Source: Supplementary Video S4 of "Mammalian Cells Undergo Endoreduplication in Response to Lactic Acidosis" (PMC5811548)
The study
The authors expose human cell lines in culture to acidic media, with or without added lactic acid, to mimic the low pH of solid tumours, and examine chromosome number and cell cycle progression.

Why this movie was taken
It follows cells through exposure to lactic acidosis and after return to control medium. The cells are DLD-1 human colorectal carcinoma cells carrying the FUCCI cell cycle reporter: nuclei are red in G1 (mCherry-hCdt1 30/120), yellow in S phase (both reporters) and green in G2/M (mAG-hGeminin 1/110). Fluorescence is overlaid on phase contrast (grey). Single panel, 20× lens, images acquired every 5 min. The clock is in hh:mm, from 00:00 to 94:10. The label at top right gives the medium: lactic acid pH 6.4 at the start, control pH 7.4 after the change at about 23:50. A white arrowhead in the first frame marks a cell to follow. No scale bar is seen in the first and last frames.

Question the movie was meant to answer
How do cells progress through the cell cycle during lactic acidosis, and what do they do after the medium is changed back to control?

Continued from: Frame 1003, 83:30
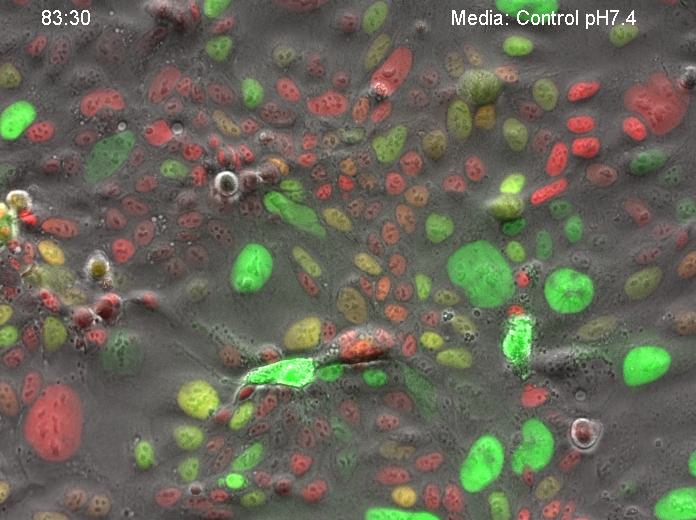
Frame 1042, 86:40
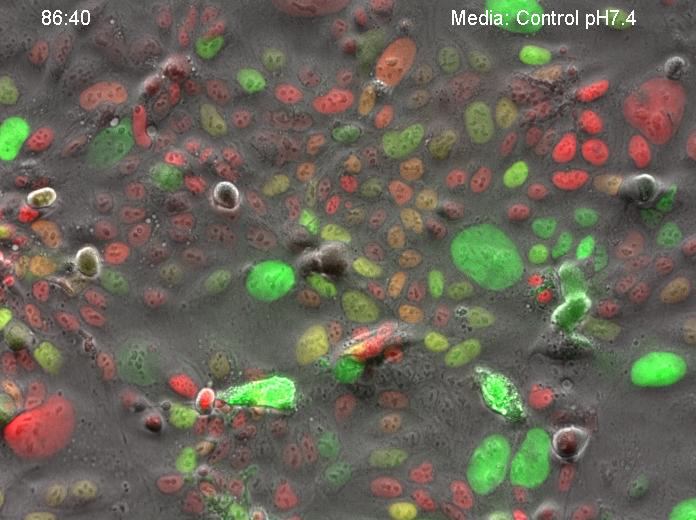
Giant cells are still entering mitosis, and the time they take to leave it varies widely. On the right, a giant releases hGeminin from its nucleus by 84:00 and rounds by 84:40. It then bends and throws out a long arm, and at 86:40 remains lobed and hGeminin-positive, probably delayed by a spindle checkpoint that APC/C cannot yet override. The central elongated nucleus moves faster: its reporter disperses by 85:40, and by 86:40 a dark, lobed body remains, suggesting prompt APC/C activation and multipolar or incomplete cleavage. The lower-central giant and the beaded one keep hGeminin without recovering, about four and eight hours after release; arrest or dying both fit. One of two flat giants below the beaded cell has begun to dim with its nucleus intact, while its partner is steadier.

Several normal-sized cells divide on time. One in the lower left rounds while still double-labelled, loses hGeminin by 85:40, and leaves two hCdt1 bodies, so double labelling does not always mean S phase, as I often assumed. One large upper hCdt1 nucleus gains some hGeminin, perhaps starting replication.

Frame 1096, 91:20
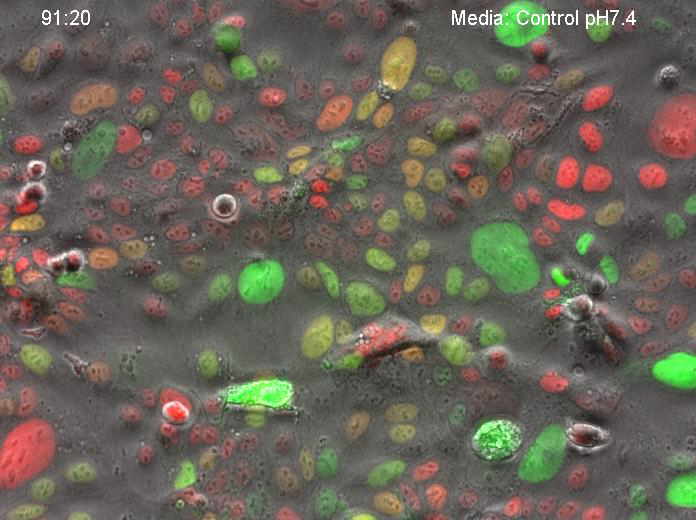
Flat giants are now leaving G2 without mitosis. Below the beaded cell, one giant's nuclear hGeminin falls to about a third between 86:30 and 90:00 while the nucleus stays flat and undivided; the beaded cell then hides it. The weakly labelled giant that faded by 83:00 regains faint hCdt1 from about 87:00, in one very large nucleus. That is the G2-to-G1 signature seen under acid, so these giants are probably endoreplicating: further rounds of S phase with no division between them.

The right-hand giant has left mitosis about five and a half hours after nuclear envelope breakdown, more likely by slippage or a late-satisfied checkpoint than by death. It draws its arm in, rounds up and dims by 89:00. By 89:40 hGeminin is gone and the body blebs violently into lobes, as cells can when cortical tension returns without an orderly cleavage. By 91:20 elongated lobes with hCdt1 are spreading, fitting multipolar or incomplete division. The faster central giant now leaves clustered small hCdt1 nuclei in flattened cytoplasm, so its exit also seems survivable. The beaded giant becomes a granular sphere and the lower-central giant stays angular; both keep hGeminin, making death likelier than an active checkpoint.

Several small hGeminin nuclei beside the right-hand giant disperse together at 90:30, perhaps sister cells or one multinucleate cell. Normal cells still divide within about 80 minutes. The large upper hCdt1 nucleus steadily gains hGeminin, strengthening the case for S-phase entry.

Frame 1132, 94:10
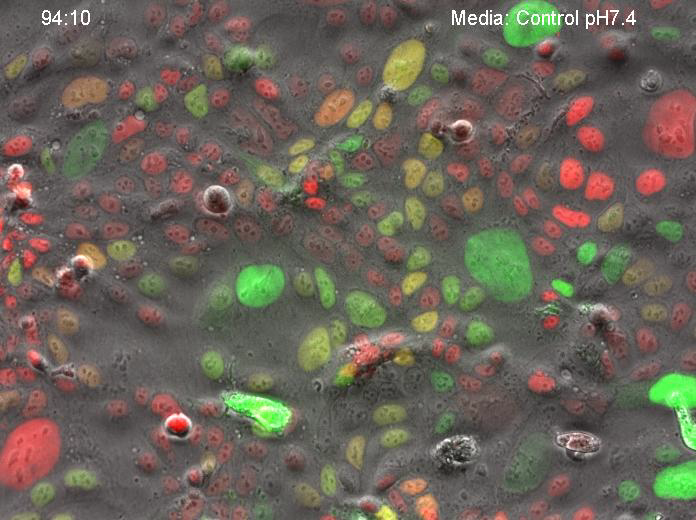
The beaded giant finally dies. It is still a granular sphere full of hGeminin at 92:00, but by 92:10 it has lost the reporter and collapsed into a refractile remnant without hCdt1 or respreading, so membrane rupture explains the loss better than APC/C. A flat giant beside it behaves differently: its nuclear hGeminin fades gradually to about a quarter while the nucleus stays large and unrounded. It is the third giant in this neighbourhood to do so, and the first, once hGeminin-positive, now carries hCdt1 alone in one very large nucleus. Mitosis skipping is therefore probable here too, long after acid was removed, although this cell shows no hCdt1 yet and failing health is possible. The lower-central giant stays angular and hGeminin-bright over 11 h after release.

Normal-sized cells still divide promptly: one right of centre has diffuse hGeminin at 91:20 and two hCdt1 nuclei by 92:20. The right-hand giant's products flatten as small hCdt1 nuclei, and the large upper nucleus gains more hGeminin, advancing through S phase.

The movie thus ends with a mixed population: most cells cycle again at pH 7.4, alongside probable polyploid giants that replicate, skip mitosis, divide irregularly or die.

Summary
FUCCI reports the cell cycle through protein destruction: hCdt1 marks G1, hGeminin accumulates through S and G2, and APC/C removes it as mitosis ends. At pH 6.4 with lactic acid, DLD-1 cells still entered S phase, but many held hGeminin for hours without rounding, and the few mitoses seen were slow or faulty. Some cells then lost hGeminin and kept hCdt1 in one undivided nucleus (about 04:00–10:00 and from 20:00), suggesting mitosis skipping and doubled genomes. The arrowhead cell was one of them. After the change at 23:50, most held cells rounded and divided from about 26:00, and by 36:00 about four in five labelled nuclei were hCdt1-dominated. Cells that had skipped did not divide then. Both groups re-entered S phase around 40:00, and a second mitotic wave was under way by 60:00. Normal-sized cells divided promptly, while the skipped cells became hGeminin-positive giants. Giants entered mitosis from 55:40, mostly leaving clustered or irregular products or dying; others lost hGeminin again without mitosis (about 78:00–83:00 and 86:30–94:10). By 94:10 the layer was crowded with cycling cells, persistent giants and dying cells.

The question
The movie answers much of it. Lactic acidosis permits S-phase progression but delays or largely blocks mitotic entry, and some G2 cells return undivided to a G1-like state. The arrowhead cell shows the whole course: weakly double-labelled at 00:00, hGeminin-dominated by 12:00, back to hCdt1 alone by 24:00 without dividing, hGeminin again from about 39:00 in a nucleus that grew about fourfold, and a first mitosis at 76:40 that failed to cleave and left a shrinking remnant. Its two skipped neighbours replicated too and entered mitosis at 55:40 and 66:40, leaving clustered small hCdt1 nuclei. Held cells that had not skipped mostly divided after the change. In the study's companion movies, cells kept in lactic acid also passed from hGeminin to hCdt1 and then stayed hCdt1-positive beyond 60 h, whereas an untreated culture kept cycling, so the second S phase probably depends on restoring the medium. Ploidy is not measured in these cells, crowding breaks many lineages, and no lactate-free acid movie separates acidity from lactate.

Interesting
Giants vary widely in route and timing: after releasing hGeminin one lost it in about 80 minutes, the arrowhead cell in two hours and another in about seven, while some skipped mitosis altogether, even in control medium. Centrosome number may set the checkpoint delay. The variation is fairly certain; the cause is a guess. Imaging labelled centrosomes, chromosomes and cyclin B1, with an MPS1 inhibitor, would test it.

Some cells showing only hCdt1 rounded and left two bright bodies (48:50, 61:30, 73:20, 80:20, 81:00). They show no hGeminin and also keep hCdt1, so reporter loss alone is not enough; hCdt1 turnover may fail too. Division is likely, the cause unknown. Endogenous geminin and Cdt1 staining, EdU labelling and reporter sequencing would distinguish these.

Rounding neighbours indented giant nuclei, which became smooth afterwards (66:20–71:30 and 72:20–75:20). Mitotic pressure may strain large, soft nuclei, perhaps damaging DNA. Reversible compression is well supported; damage is speculation. Lamin A/C staining, a 53BP1 reporter and blocking neighbour rounding with a ROCK inhibitor would test it.

